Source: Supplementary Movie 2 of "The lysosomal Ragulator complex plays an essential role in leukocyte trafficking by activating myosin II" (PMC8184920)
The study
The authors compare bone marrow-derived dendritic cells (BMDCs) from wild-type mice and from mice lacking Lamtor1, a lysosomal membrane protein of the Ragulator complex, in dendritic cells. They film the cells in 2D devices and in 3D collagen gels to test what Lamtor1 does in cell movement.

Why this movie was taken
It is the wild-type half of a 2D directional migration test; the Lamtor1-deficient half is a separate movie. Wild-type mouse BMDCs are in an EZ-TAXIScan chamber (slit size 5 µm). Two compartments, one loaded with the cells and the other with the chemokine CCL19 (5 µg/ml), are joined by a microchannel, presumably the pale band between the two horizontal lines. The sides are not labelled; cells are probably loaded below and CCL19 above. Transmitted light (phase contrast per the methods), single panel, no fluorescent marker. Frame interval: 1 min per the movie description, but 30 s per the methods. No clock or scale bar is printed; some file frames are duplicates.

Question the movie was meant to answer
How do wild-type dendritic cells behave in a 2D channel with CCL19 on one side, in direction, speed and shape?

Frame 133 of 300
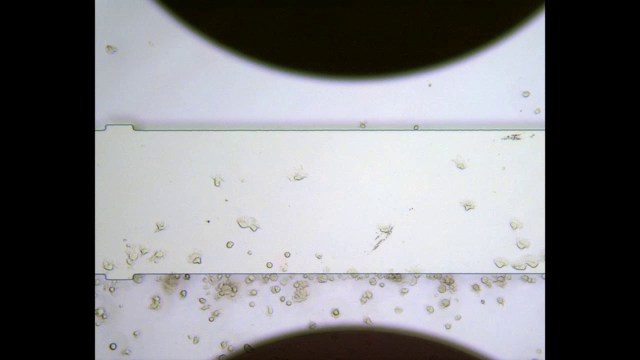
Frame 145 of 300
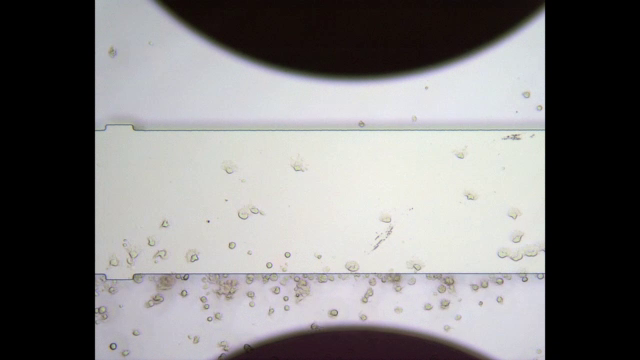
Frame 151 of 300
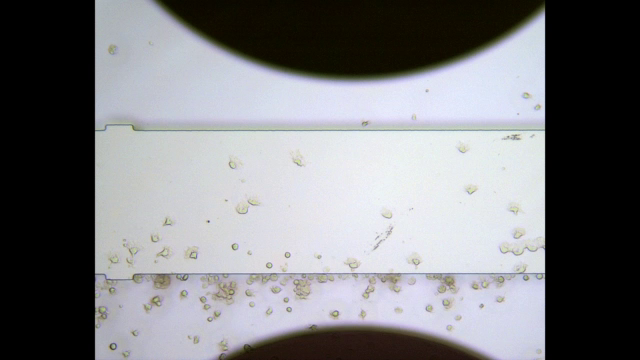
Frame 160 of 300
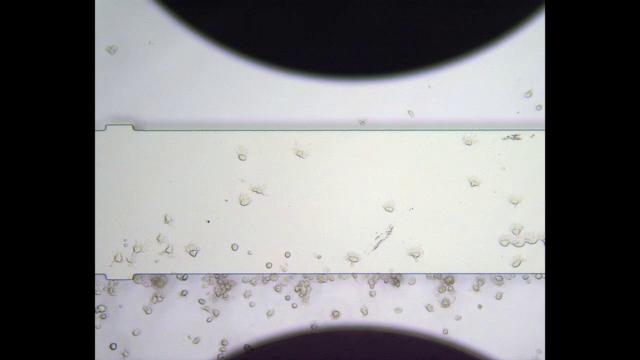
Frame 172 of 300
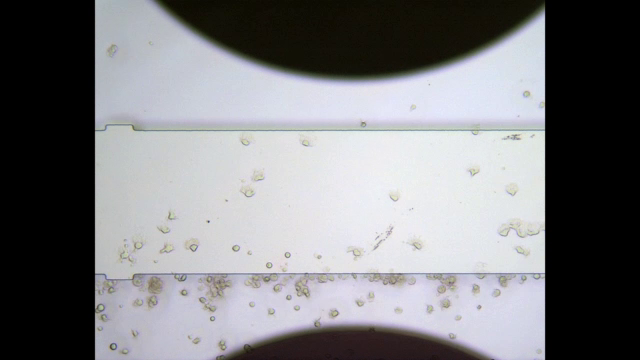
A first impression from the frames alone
Cells line up side by side across the gradient, advance as a scalloped row, then split without losing course. Seen: cells entering next to each other form a chain of bodies at right angles to travel, with veils forming an almost continuous front. It climbs at about single-cell pace, absorbs a slower cell ahead, and splits around frames 213-221. A second group of three, separate near frame 238, closes into a similar line by about frame 280. Two such lines make pure accident less likely, though crowding could still produce them. Inference: cells may be held level by lateral adhesion, by veils stopping at contact so that each only extends forward, or by local CCL19 removal. CCR7 is known to internalise CCL19, so cells directly behind others would sense less ligand and cells abreast would share the front. The notes treat the row as loose contact and do not ask why it lies across the gradient.

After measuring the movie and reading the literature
Dendritic cells briefly climb as a touching row
In one movie, one row of four or five immune cells that entered a channel side by side climbed toward the attractant in contact and then drifted apart, and tracking does not show that anything beyond coincident entry, similar speeds and crowding kept them level.

What could not be tested comes first: there is no replicate wild-type slit movie, no ligand image and no adhesion block, so the cause of the row is inferred.

In a thin slit with CCL19 on one side, one row of touching wild-type dendritic cells climbs as a scalloped line. Three tracked cells enter within 12 file frames and about 30 px of one another, beside a further cell at the picture edge, and form the line by frames 134-140. They climb at 2.5 px per distinct image, against 2.25 for other cells. They catch a slower cell, which slots between two of them. The line opens at frames 213-220 with all cells still climbing, and the spread grows from 4 to 13 px. The proposed second row converges sideways, but its cells change order and are not held level.

Is more than coincidence needed? An entry cluster of this size occurs in 37% of shuffles. Across 39 tracks, touching pairs are abreast more often than jittered tracks predict (58% against 39%, p=0.02), but not without the row (43% against 38%, p=0.27). Level-keeping behaves the same way (p=0.045, then 0.41). Outside the row, 5 of 11 contacts rotate toward abreast and 4 of 11 away. The mutant movie shows no row excess. Against this reading, the row lasts longer than nearly all jittered controls (26 images, p=0.037) and its early spread is tighter than in all 91 comparison triples. It was selected for being level, which weakens both values, but contact adhesion stays open at about 27%.

A scarcity of close fore-and-aft contacts (p=0.047 without the row) fades after scaling to cell shape (p=0.17), so geometry may explain it.

Local CCL19 removal predicts slowed followers. Followers are indeed slower than isolated cells (1.75 against 2.75 px per image), and 9 of 11 cells are slower while following (p=0.067). Yet leaders are slowed equally after adjustment for position and time, with both intervals including zero, and the cell directly behind the row keeps pace. Crowding fits better.

The paper uses the assay for individual direction and velocity only (Supplementary Fig. 2). The nearest opened work concerns depletion waves with undirected followers. I put coincident entry with similar speeds and crowding at about 65%. What remains is one row in one movie, a modest lead.

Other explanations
1. Transient lateral adhesion or veil contact inhibition (about 27%). For: contact for roughly 80 file frames, the long run (p=0.037), tight early spread, one inserted cell that stays beside its left neighbour. Against: no effect outside the row, trio 2 changes order, rotations go both ways, no row excess in the Lamtor1-deficient movie. Not directly tested.

2. Local CCL19 removal by neighbours (about 5%). For: followers with a cell 8-30 px ahead are slower than isolated cells, 1.75 against 2.75 px/image (45 intervals from 13 cells; 111 from 18; pooled p=2e-8), and 9 of 11 cells are slower when following (p=0.067). Against: leaders are slowed equally once position and time are adjusted (follow -0.32, CI -0.75 to 0.19; lead -0.26, CI -0.53 to 0.09), so this looks like crowding and the slow left entrance. The one cell directly behind the row climbs at 2.25-3.25 px/image while following, similar to 2.5-3.5 afterwards. In the Lamtor1-deficient movie the raw follower deficit is 1.75 against 2.25 (p=0.04), but adjusted it is +0.21 (CI -0.30 to 0.62) and 12 of 26 cells are slower. CCL19 was not imaged.

3. Artefact (about 3%). Drift negligible, duplicates removed, bodies plain by eye. The row runs off the picture edge, so its full length is unknown.

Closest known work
Nearest opened: PMC4794234. Dictyostelium cells depleting folate form a dense leading wave with undirected cells behind. Same: a front lying across a gradient. Differs: a population wave made by depletion; here a few touching cells, and the one cell behind stays directed.

PMC13061319 (opened): macrophages deplete C5a and form a coherent front wave. It cites Alanko et al. 2023 (CCR7 as sensor and sink for CCL19, collective leukocyte migration), not found in PMC searches and not opened; the closest lead for dendritic cells.

PMC7213982 (opened): non-chemotactic Dictyostelium bands through tail-following; almost 60% of cases at 0-30 degrees, head to tail. Here contacts in the row lie abreast.

PMC9234131 (opened, passages) and PMC9395945 (opened, no keyword match): dendritic cell guidance by CCR7 ligands; no contact rows in what was read.

PMC7220926 (abstract only): paired neutrophils take alternate branches.

Left as new: only the description of one small touching dendritic-cell row with one insertion.

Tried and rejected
General abreast preference: gone without the row (p=0.27), absent in the mutant movie. Level-keeping by contact: gone without the row (p=0.41; mutant p=0.67). Avoidance of fore-and-aft contact in wild-type only: dropped, because scaling to cell shape leaves p=0.125 (0.17 without the row). Rotation into abreast: 5 toward, 4 away of 11 contacts outside the row. Follower slowing by ligand removal: strong pooled difference, but leaders slow equally after adjustment and the intervals include zero. Trio 2 as a level line: order changes. Drift and duplicates: excluded. A null with free shifts in x and time was not used, because it destroys entry clustering.

